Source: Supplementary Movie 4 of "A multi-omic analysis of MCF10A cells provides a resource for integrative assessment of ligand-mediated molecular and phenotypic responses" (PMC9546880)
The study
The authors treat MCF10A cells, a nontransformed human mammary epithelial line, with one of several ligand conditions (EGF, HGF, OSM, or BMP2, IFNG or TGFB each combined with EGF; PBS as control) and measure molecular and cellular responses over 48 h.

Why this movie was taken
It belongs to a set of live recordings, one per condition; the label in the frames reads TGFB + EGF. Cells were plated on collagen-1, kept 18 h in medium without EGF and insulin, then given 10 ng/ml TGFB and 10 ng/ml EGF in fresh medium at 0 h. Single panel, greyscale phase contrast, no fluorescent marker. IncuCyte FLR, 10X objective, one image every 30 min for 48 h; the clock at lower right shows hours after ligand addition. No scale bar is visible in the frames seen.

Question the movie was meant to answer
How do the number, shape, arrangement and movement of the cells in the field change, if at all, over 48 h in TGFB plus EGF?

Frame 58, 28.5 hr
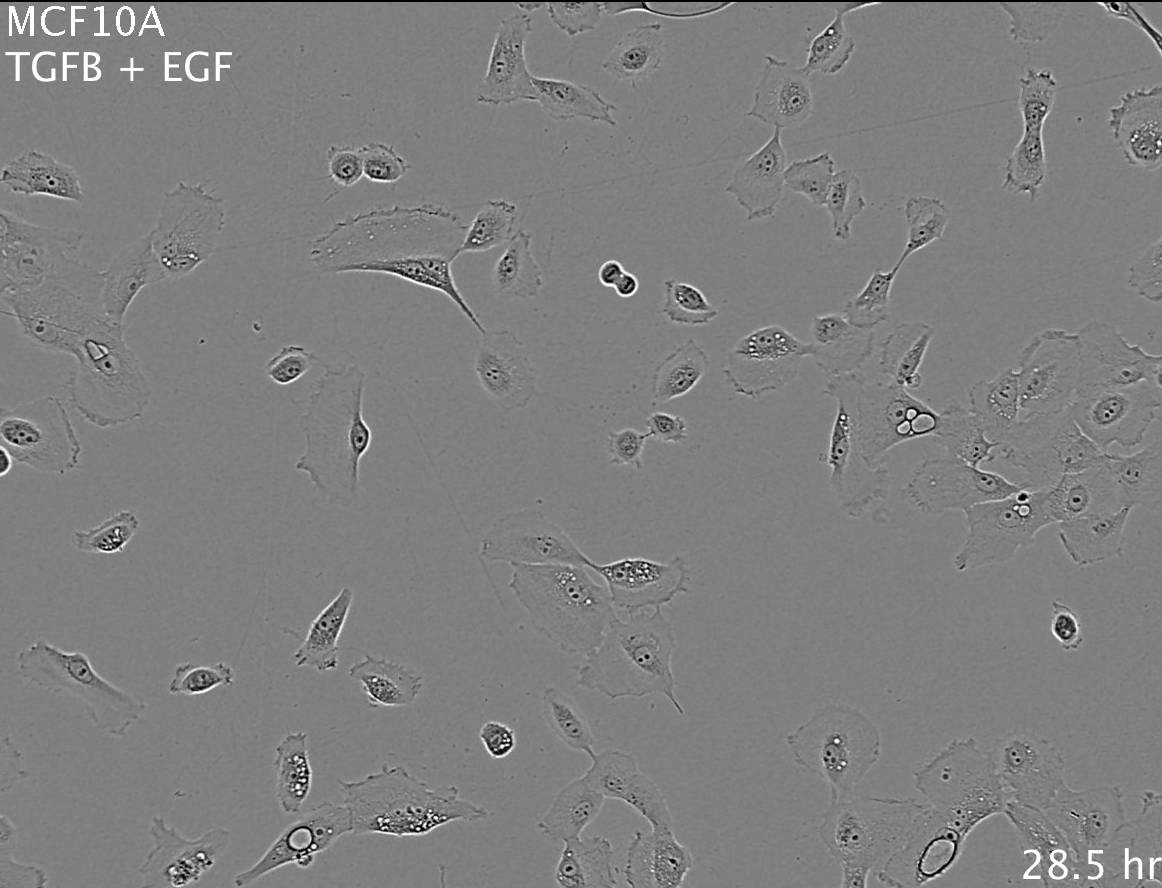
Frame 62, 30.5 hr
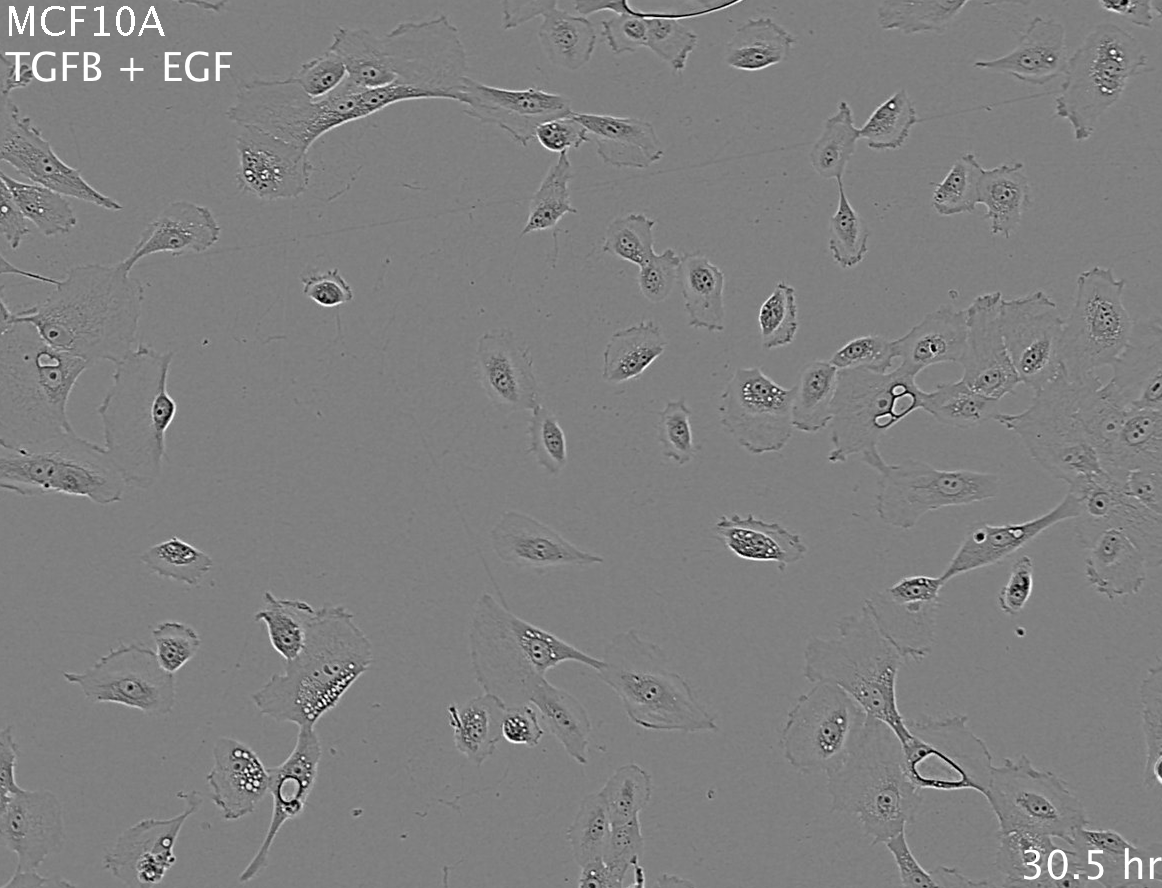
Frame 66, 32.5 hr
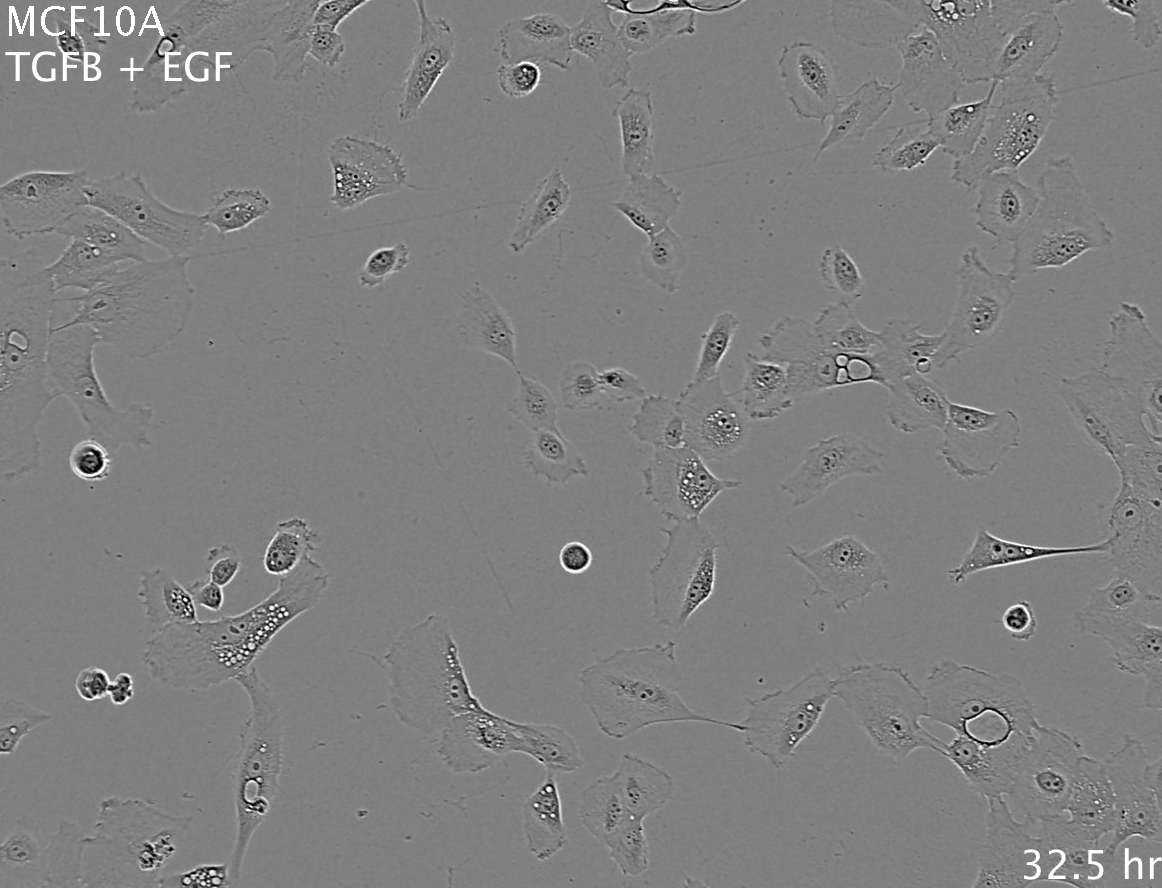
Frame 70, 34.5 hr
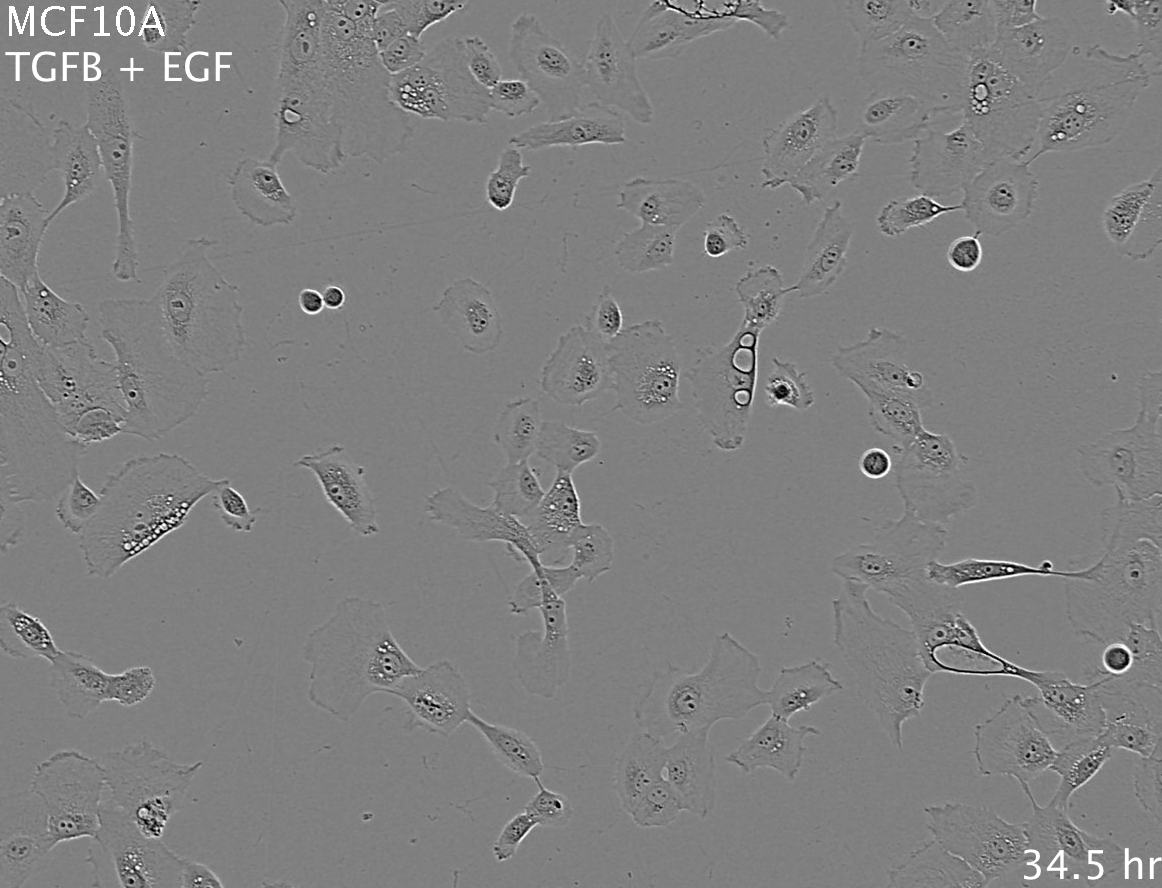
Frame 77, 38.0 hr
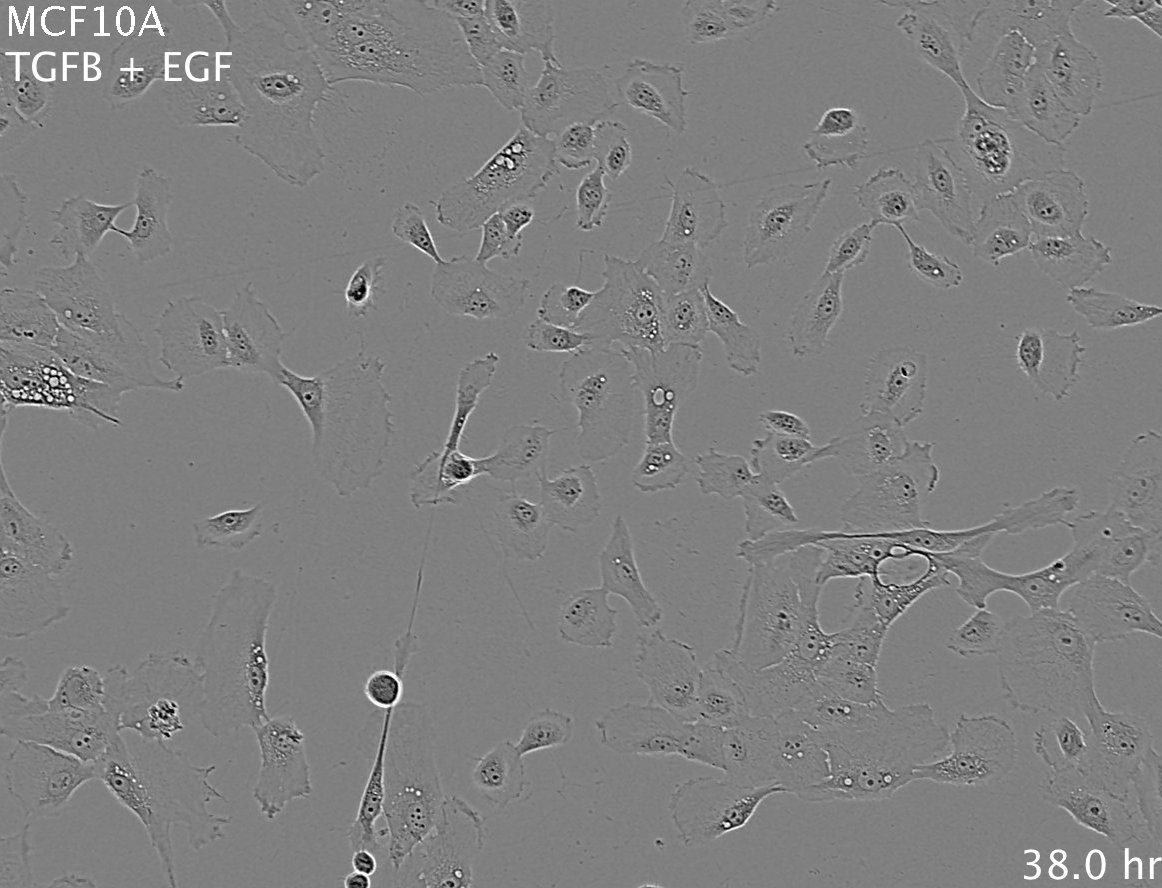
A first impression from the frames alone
A sharp-rimmed oval lasts about 20 h in or through one cell and deforms with tension around it. Seen: the oval is clear by 28.5 h. It goes from oval to angular to round to a long teardrop (about 34.5 h), then narrows, reopens, becomes a circle near 43.5-45 h as a bordering spindle lets go, and buckles by 48 h. From about 43.5 h it appears enclosed by one cell's cytoplasm and ringed by small vacuoles. Inference: it could be a giant vacuole or a through-hole (tunnel) in a living epithelial cell, with a stiff or contractile rim. A hole open for this long would be unusual. The ring of small vacuoles suggests membrane traffic or fusion at the rim, which would favour a vacuole. Because it rounds up when a neighbour releases, it may report tension.

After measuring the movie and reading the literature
Giant fluid vacuole stretches with its crawling cell
In one crawling human breast epithelial cell, what looks like a fluid-filled bubble bigger than the nucleus lasts at least 19.5 hours, roughly doubles in outline area, and is repeatedly stretched and rounded again; three similar bubbles were seen in other cells, one of which shrank.

No dye or z-stack exists for this movie, so what follows rests on phase contrast. The object itself is real. A sharp-rimmed oval enters the bottom of the TGFB+EGF field by 28.5 h and is followed to 48 h. Its birth is off-field.

It is best read as a giant fluid vacuole in one spread cell. Its dark rim is nearly complete in 7 of 7 frames (83-100% of rays), whereas two openings between cells have a weaker, broken rim (25-36%). A nucleus is pressed against it from early frames and small bright vacuoles collect along the rim later. Three comparable ovals were found. One at the left lies against its cell's nucleus and shrinks to a small remnant while the cell survives. One at top right is seen only at the end. One in IFNG+EGF is carried by an almost isolated crawling cell, grows from 367 to 780 px, then falls to 541 px as the cell rounds, still enclosed. A gap among neighbours cannot do that. Thus only one of three ovals followed for hours shows net growth to the end of its record. A through-hole in the tracked cell is unlikely but not formally excluded.

The tracked oval changes shape greatly and reversibly: aspect ratio 1.4 at 32.5 h, 5.7 at 35 h, 1.4 at 36.5 h, 3.2 at 41 h, 1.2 at 45 h and 2.2 at 48 h. Outline area stays within 1349-1439 px across the largest relaxation, and roughly doubles, unevenly, over the record. This fits a fluid compartment deformed by its host. Evidence for tension is weak: one of three measures of the surroundings follows aspect ratio (rho -0.56), two do not, and most of the late rounding precedes the visible release of the spindle. Cause is untested.

The source paper's searched passages, Fig. 2 and supplement text do not report vacuoles. The nearest known result is the giant unilocular vacuole of suspended MCF-10A cells, promoted by actin disruption and reported absent from adherent drug-treated cells. A preprint ties TGF-beta-driven EMT in MCF10A to vacuolisation and macropinocytosis, a plausible source. An emptied entotic vacuole remains possible.

This is a new case of a known kind. What is left as new is modest: one attached, crawling cell keeps and enlarges such a vacuole for most of a day while it is stretched and recovers. Fluid-phase dextran, membrane dye and z-stacks would settle identity; more fields would settle frequency and ligand dependence.

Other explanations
(1) Through-hole or tunnel in one cell (about 5%): lucent interior resembles background and phase contrast cannot show a roof or floor. Against: persistence with growth, small vacuoles on the rim, and the similar IFNG object retained in a rounded cell (an analogy, not a test of this oval). (2) Gap among several cells (about 2%): against it are rim contrast compared with true gaps and persistence while neighbours exchange; parts of the border do touch other cells. (3) Emptied entotic (cell-in-cell) vacuole (about 10% as origin; a subset of the vacuole reading): MCF10A makes entotic vacuoles whose inner cells die and degrade (PMC7822940) and concentric figures appear in IFNG+EGF. Against: no inner cell or obvious corpse over 19.5 h, and growth rather than emptying; birth is off-field, so not excluded. (4) Contractile rim actively shaping the oval: cannot be tested without actin or myosin markers. (5) Bubble, dirt or compression artefact (<2%): it travels with the cell and nucleus and similar objects occur elsewhere.

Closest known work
Nearest: PMC11542918 (passages opened): MCF-10A cells form a giant unilocular vacuole by a macropinocytosis-like process, small vacuoles growing and fusing. Same line and look. Differs: in suspension, strongly promoted by actin disruption; adherent cells given LatB or CytoD did not form them, and those in reattached cells broke into smaller vacuoles and vanished. The shrinking left-hand oval here resembles that last result. Left as new: a giant vacuole persisting, with net growth, in 1 attached cell without actin drugs, and its reversible stretching. PMC12485954 (preprint passages): EMT driven by ERK2/TGF-beta in MCF10A raises vacuolisation, endolysosomes and macropinocytosis; no single giant deforming vacuole in the passages read. PMC7822940 (opened): entotic vacuoles in MCF10A. PMC12496203 (opened): vacuolar-lumen gene terms only. PMC10160022 (opened): no match for vacuoles. Abstract only: PMC4329815 (enlarged macropinosomes, methuosis), PMC5490010 and PMC10959525 (endothelial transcellular tunnels).

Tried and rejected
Texture orientation around the oval against AR: no relation. Minimum flanking width against AR: no relation. Spindle release as cause of rounding: timing against it (a check with). Automatic detector across six movies: found the tracked oval in few frames and missed plainly visible ones in IFNG, so its zeros are not used. Fusion at f67-69 (line inside the oval at f68, 990 to 1233 px): fold, septum or overlying cell edge cannot be told apart; f68 could not be segmented. Third gap control at f84 misplaced and discarded; its value was 56%, nearer the oval than the two valid gaps. Ligand ranking not claimed: one field per condition and different densities.

